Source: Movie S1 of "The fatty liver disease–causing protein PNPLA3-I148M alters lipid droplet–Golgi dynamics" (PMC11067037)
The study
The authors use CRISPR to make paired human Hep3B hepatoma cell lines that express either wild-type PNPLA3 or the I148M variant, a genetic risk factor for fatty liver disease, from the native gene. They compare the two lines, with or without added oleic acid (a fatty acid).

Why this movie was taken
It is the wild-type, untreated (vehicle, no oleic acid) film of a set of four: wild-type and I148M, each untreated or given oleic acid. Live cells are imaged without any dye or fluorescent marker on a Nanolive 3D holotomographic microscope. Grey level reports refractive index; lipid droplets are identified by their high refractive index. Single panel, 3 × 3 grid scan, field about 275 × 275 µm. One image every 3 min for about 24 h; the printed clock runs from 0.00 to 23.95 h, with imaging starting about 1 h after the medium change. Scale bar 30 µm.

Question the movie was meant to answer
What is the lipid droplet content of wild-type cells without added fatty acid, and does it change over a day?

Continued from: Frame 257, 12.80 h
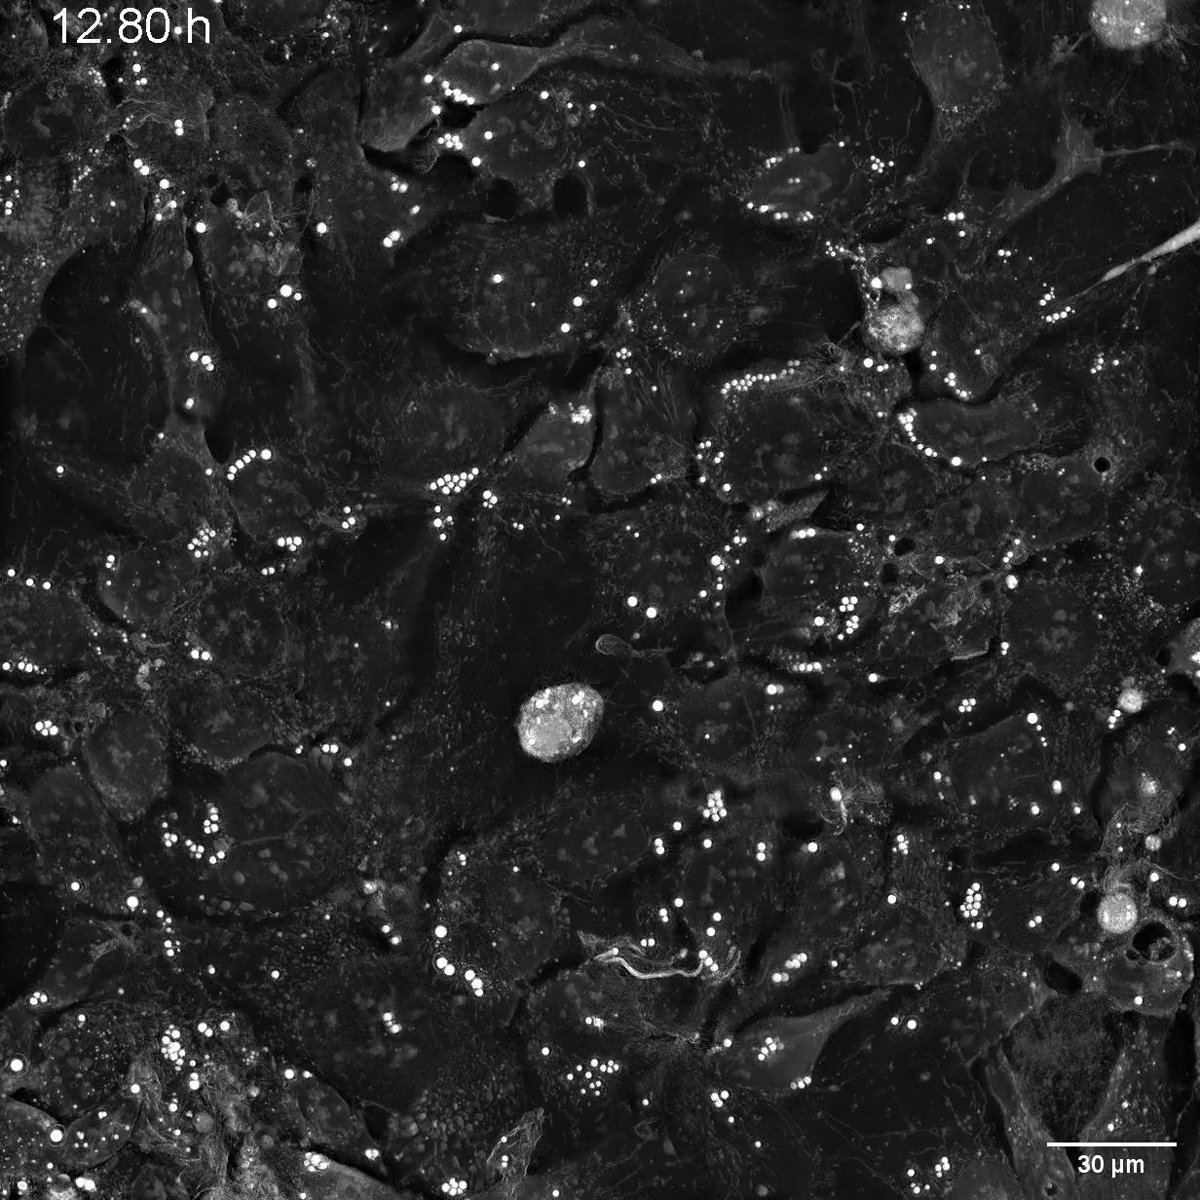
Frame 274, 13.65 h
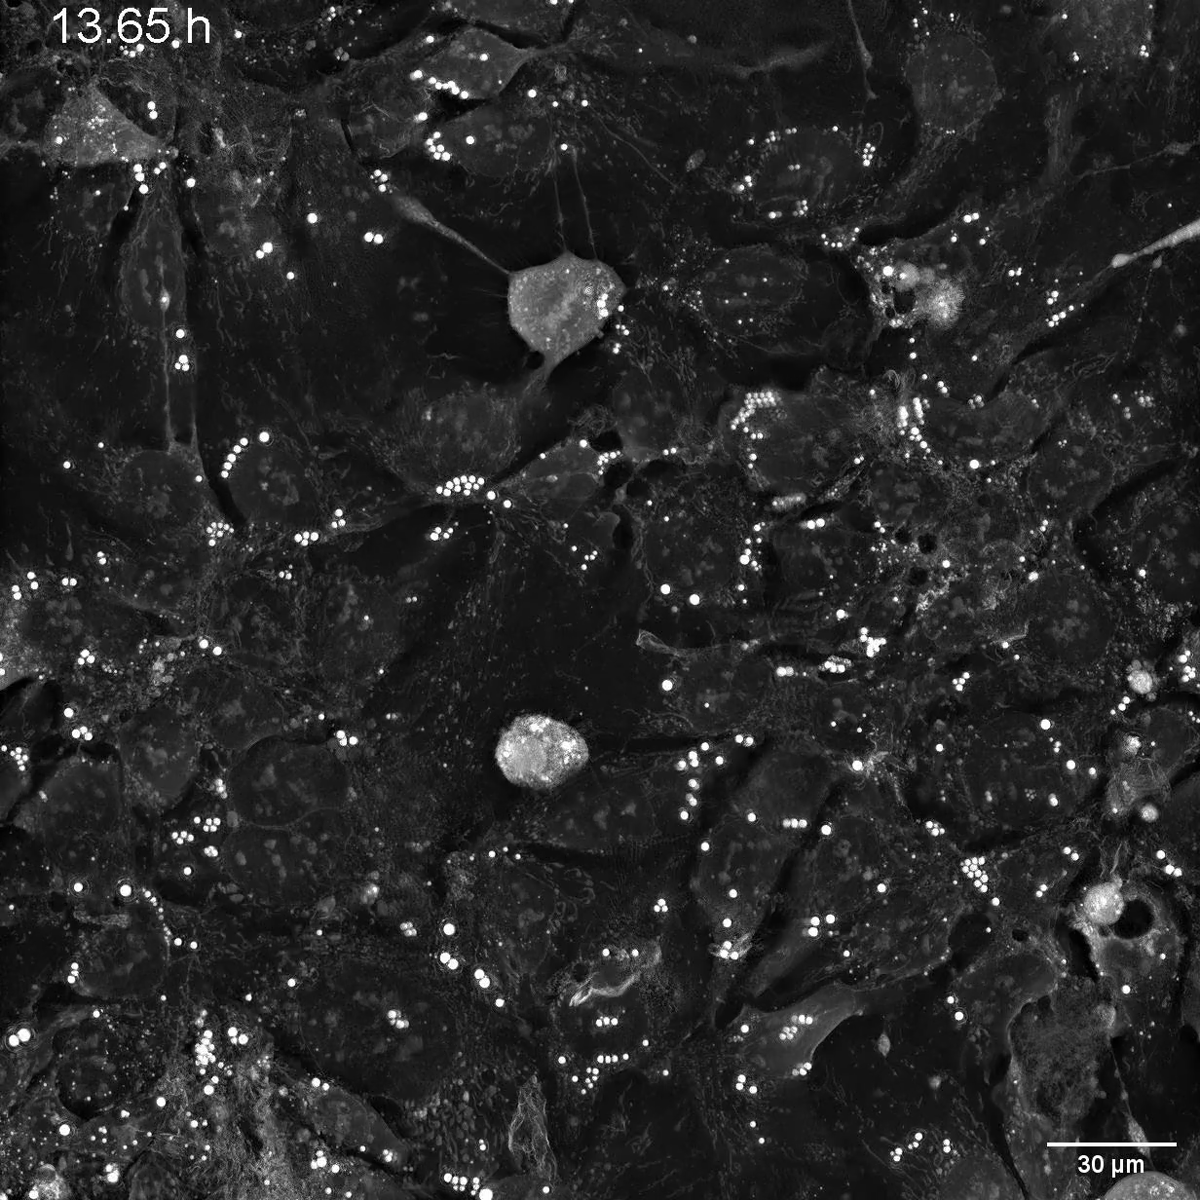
Mitosis dominates this interval. At the upper-left margin, a droplet-rich cell draws in and shows a sharp metaphase band at 13.10 to 13.15 h; by 13.20 h the chromosomes have split into two separating sets, anaphase, and a narrowing neck by 13.40 h marks cytokinesis toward the field edge. The daughter in view, full of small droplets, is a spreading triangle by 13.65 h.

A large cell above the central gap stays flat until about 13.10 h, then pulls in its margins and is dense by 13.65 h, anchored by a thick process and thin retraction fibres, which probably mark old adhesions. A diagonal band suggests chromosomes aligning, though cleavage has not begun. Its few droplets crowd to one side, so they may be shared unequally.

The rounded cell at top right blebs at about 13.0 to 13.1 h, then gives way to flattened, droplet-bearing cytoplasm by 13.50 h. That fits mitotic exit, although cleavage is not resolved at the field edge.

Right of the gap, the curved droplet row folds into a block at one corner of its cell, with similar droplet sizes. Fat is repositioned and partitioned, without clear net synthesis or lipolysis.

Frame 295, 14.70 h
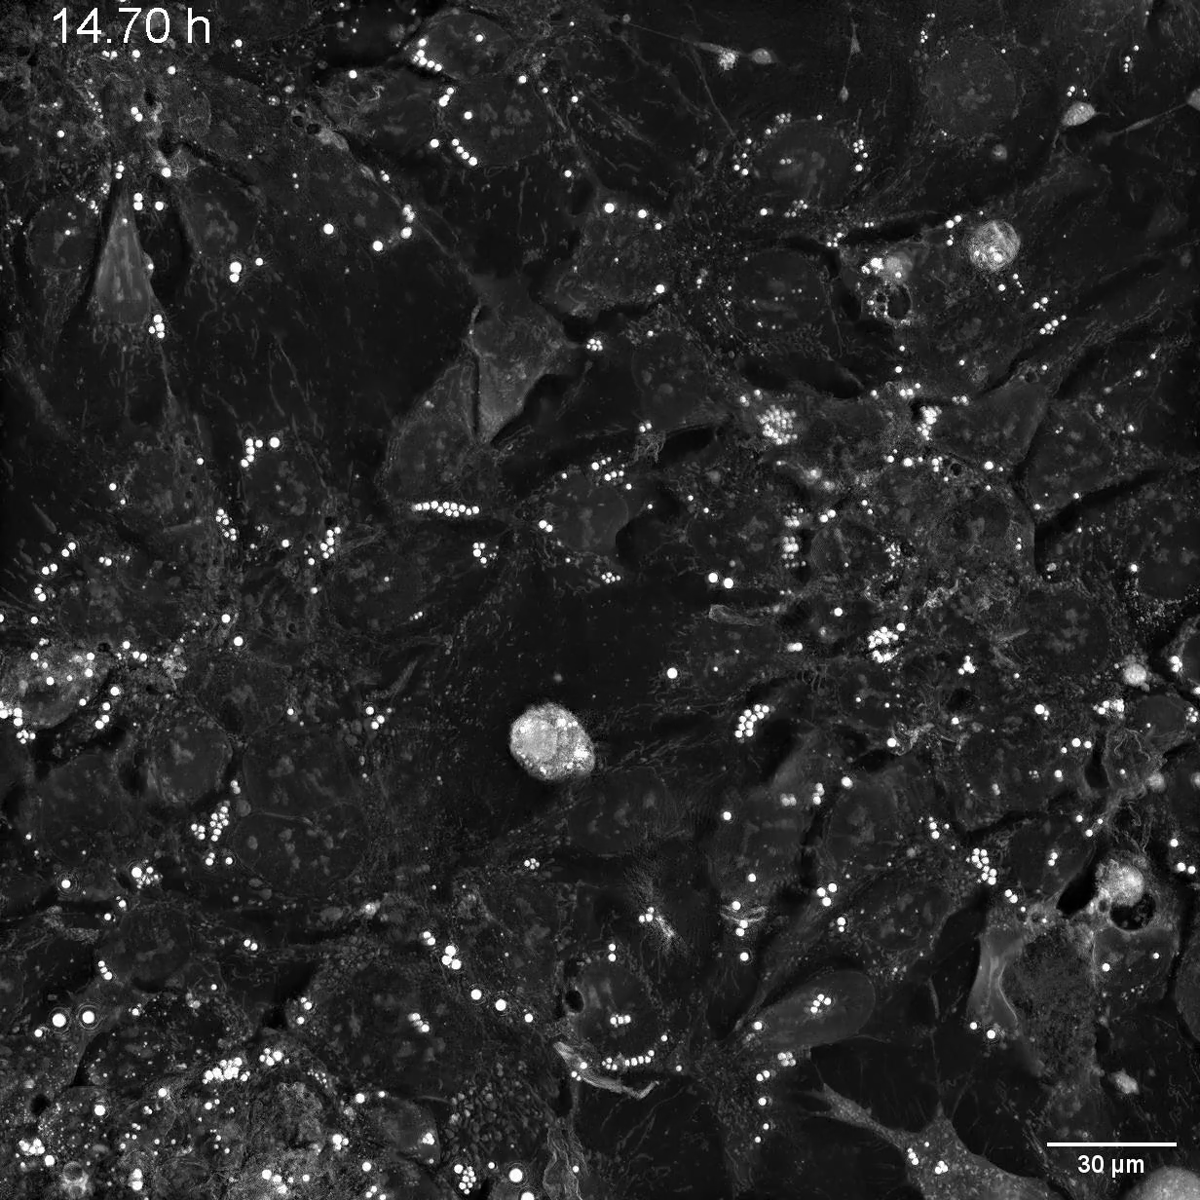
The cell above the central gap completes mitosis, confirming the earlier reading. It is nearly spherical at 13.80 h, and by 14.00 h cytokinesis has left two dense daughters joined by a narrow bridge. They separate by 14.20 h and are largely flat by 14.70 h, the lower one having spread along the mother's anchoring process, consistent with retained adhesions guiding recovery. Most visible droplets, crowded to one side of the mother, stay with the upper daughter, so the split is uneven, as in the likely division at lower right.

Beneath the gap, scattered droplets gather into a tight cluster of about a dozen by 14.20 h, then draw into a curved group. The block right of the gap becomes a rosette. Droplet sizes look similar, so this is packing without clear net synthesis or lipolysis.

At upper left, the narrow cell thickens as its long fibres disappear, probably through rear retraction. A cell at lower right becomes dense and branched by 14.70 h; retraction or early rounding are both possible.

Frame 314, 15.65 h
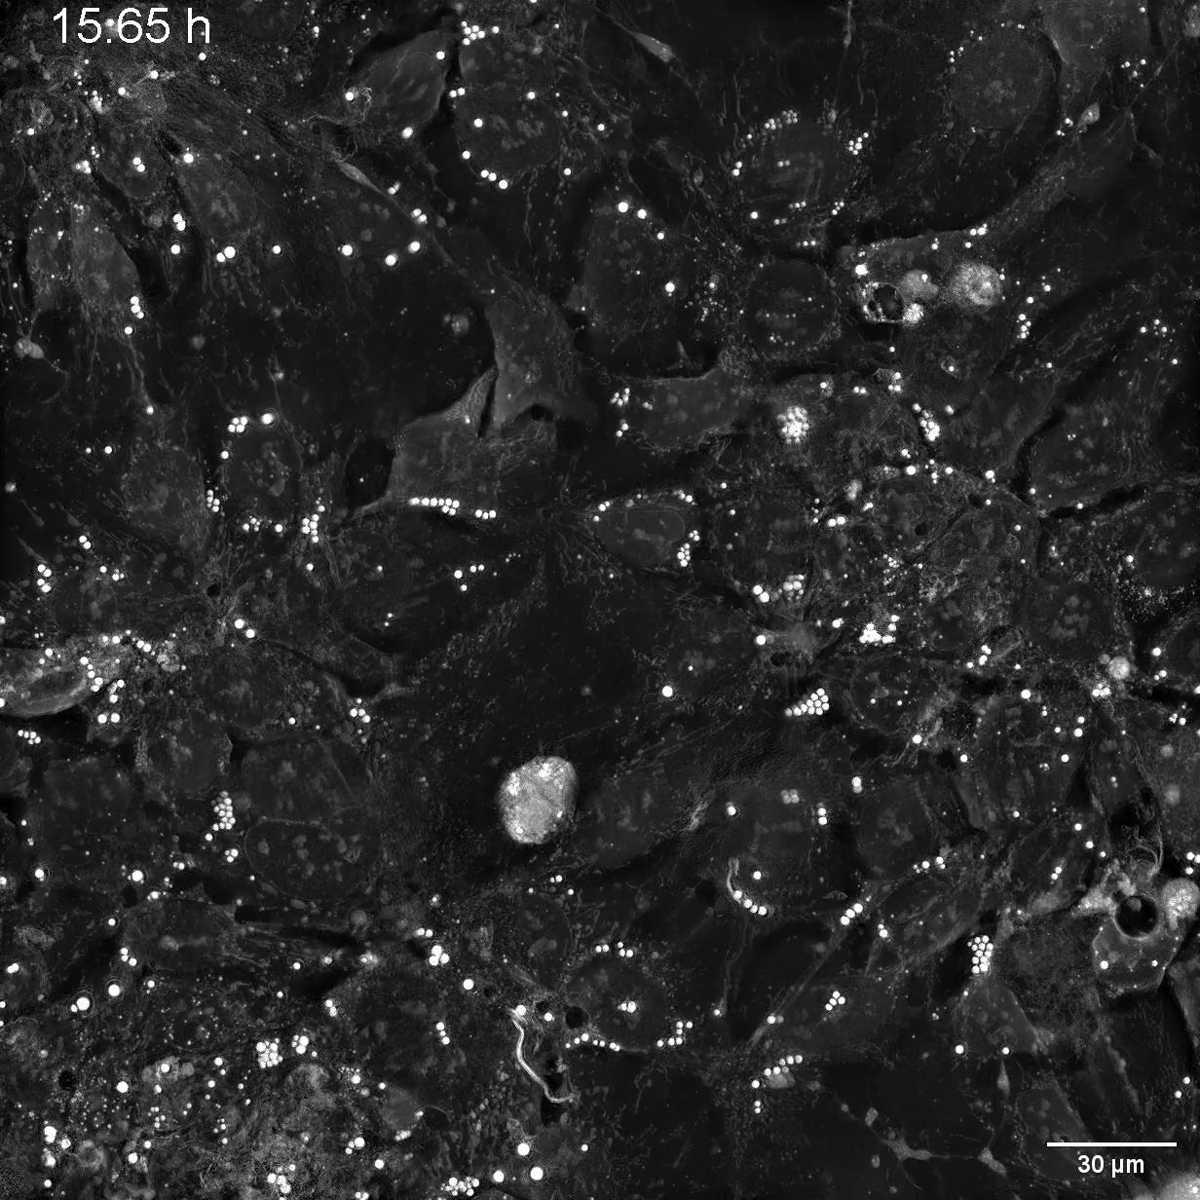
The branched cell at lower right was migrating or retracting, not entering mitosis. Its body pulls back toward the field edge, and by 15.00 h its thick processes have thinned to a beaded thread, a retraction tail that still persists at 15.65 h. It neither rounds nor cleaves.

Fat is again repositioned. Beneath the gap, the curved group of about a dozen droplets regathers, loosens around 15.00 h and packs tightly by 15.20 h, then is drawn toward one corner of its cell. Below it, a few droplets align along a curved fold, probably guided by the local cytoskeleton or membrane shape. Droplet sizes stay similar, without clear net synthesis or lipolysis.

At upper left, the thickened narrow cell spreads broadly again, so its contraction was reversible. Near the right margin, a cell thickens around a large cavity; its low refractive index argues for a fluid vacuole or an intercellular gap rather than fat. The dense round cell in the gap drifts, still unspread.

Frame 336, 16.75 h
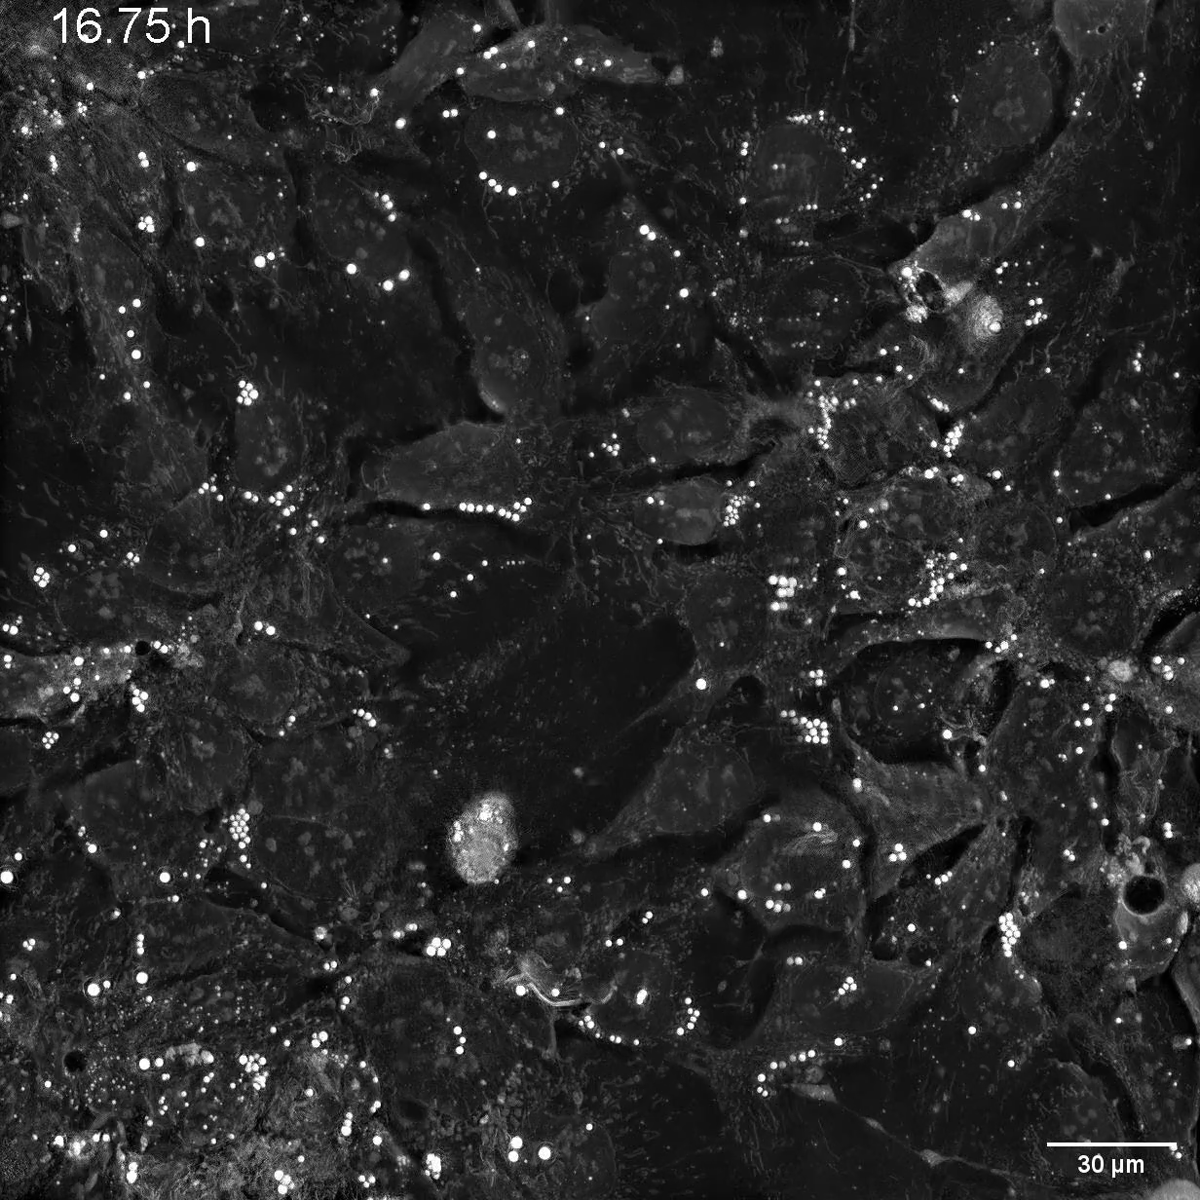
A cell at the right margin divides. It thickens from about 15.75 h, is rounded by 16.15 h, elongates and furrows by 16.35 h, and by 16.45 h is two dense bodies, which flatten within about a quarter of an hour. Both carry some droplets.

The cells below and right of the central gap instead contract and pull apart, opening clefts, most clearly by 16.55 to 16.75 h, probably as actomyosin tension outpaces adhesion; these do not round up or cleave.

The dozen-droplet cluster there flattens by 15.85 h, splits by 16.00 h, spreads into an angled group and is compact again by 16.75 h. Such reversible packing within an hour, at similar droplet size, fits mechanical or cytoskeletal transport rather than lipid turnover. The rosette right of the gap likewise unrolls into a curved row. In the cell below, the curved fold shifts across the nucleus and leaves most of its aligned droplets behind, so the fold's guidance was at best temporary.

The two dense cells above the gap, probably the recent daughters, thin out and show nuclei with nucleoli, consistent with interphase recovery.

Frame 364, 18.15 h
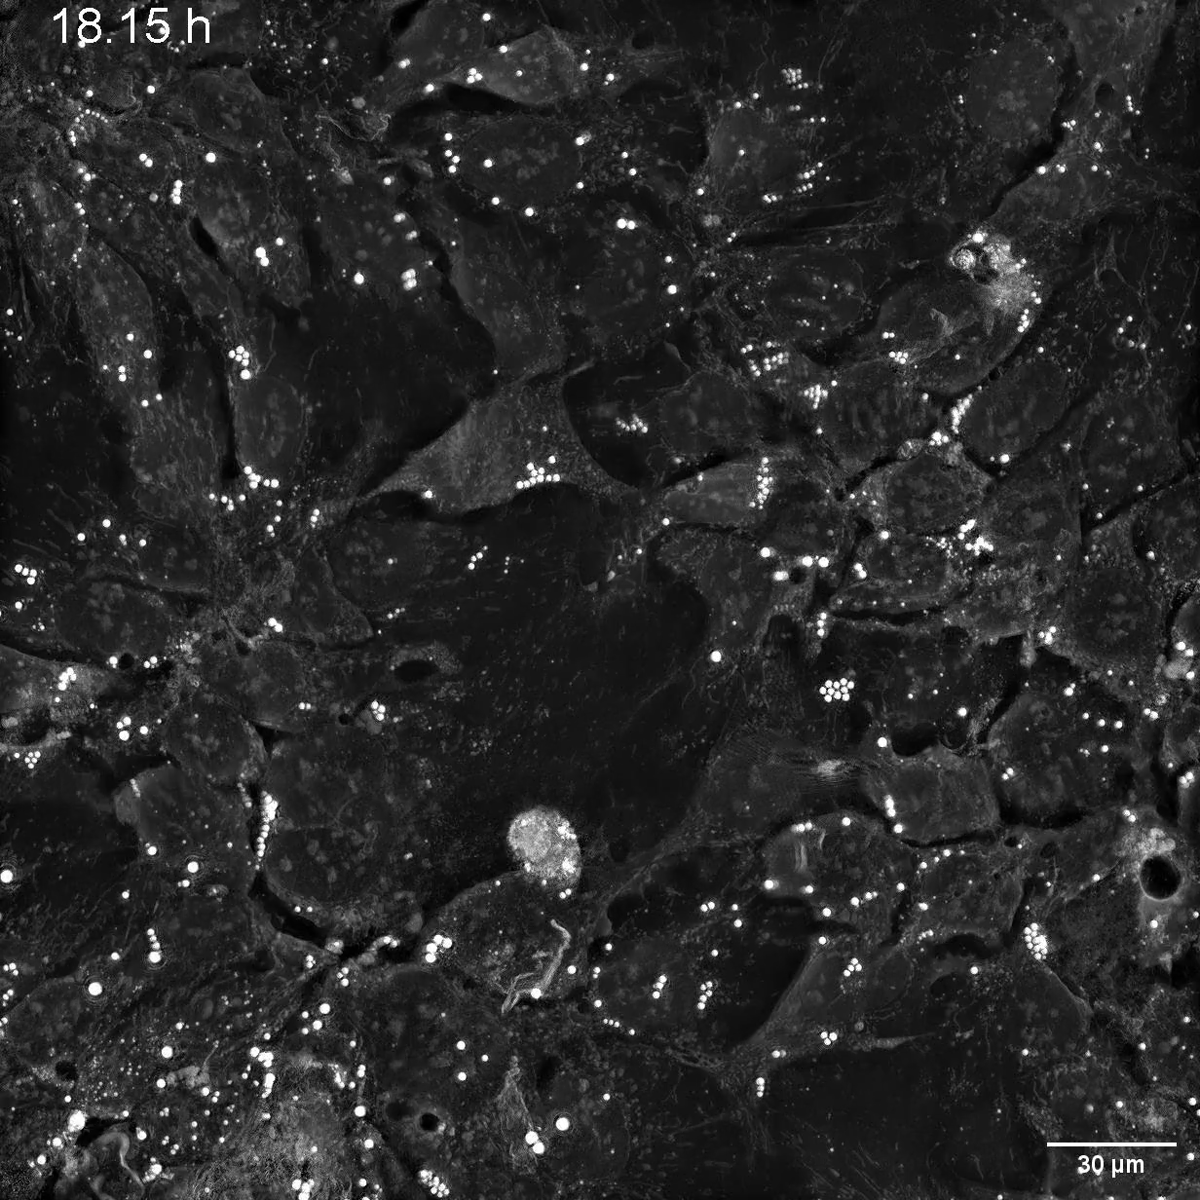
The monolayer is trading one set of openings for another while its fat store stays steady. Below and right of the central gap, the contracted cells spread again and largely close the clefts around them by 18.15 h, so that pulling apart was reversible. On the gap's upper margin, a cell instead draws in and thickens, most clearly after 17.70 h. The nucleoli seen in it at about 17.55 h are no longer resolved by 18.05 h and its centre turns grainy, which suggests chromosome condensation and entry into mitosis; it has not yet rounded, so simple actomyosin contraction remains possible.

That cell's droplet row bunches from about 17.45 h into a clump. The dozen-droplet cluster right of the gap splays at 17.20 h, then repacks into a rosette, while at lower left a cluster is flattened into a line beside a widening cleft. Similar droplet sizes again favour repositioning over net synthesis or lipolysis.

At lower right, the long retraction tail is gone by 18.15 h, probably released or retracted. The dense round cell drifts to touch the cell below the gap but still does not spread. No cleavage is evident.

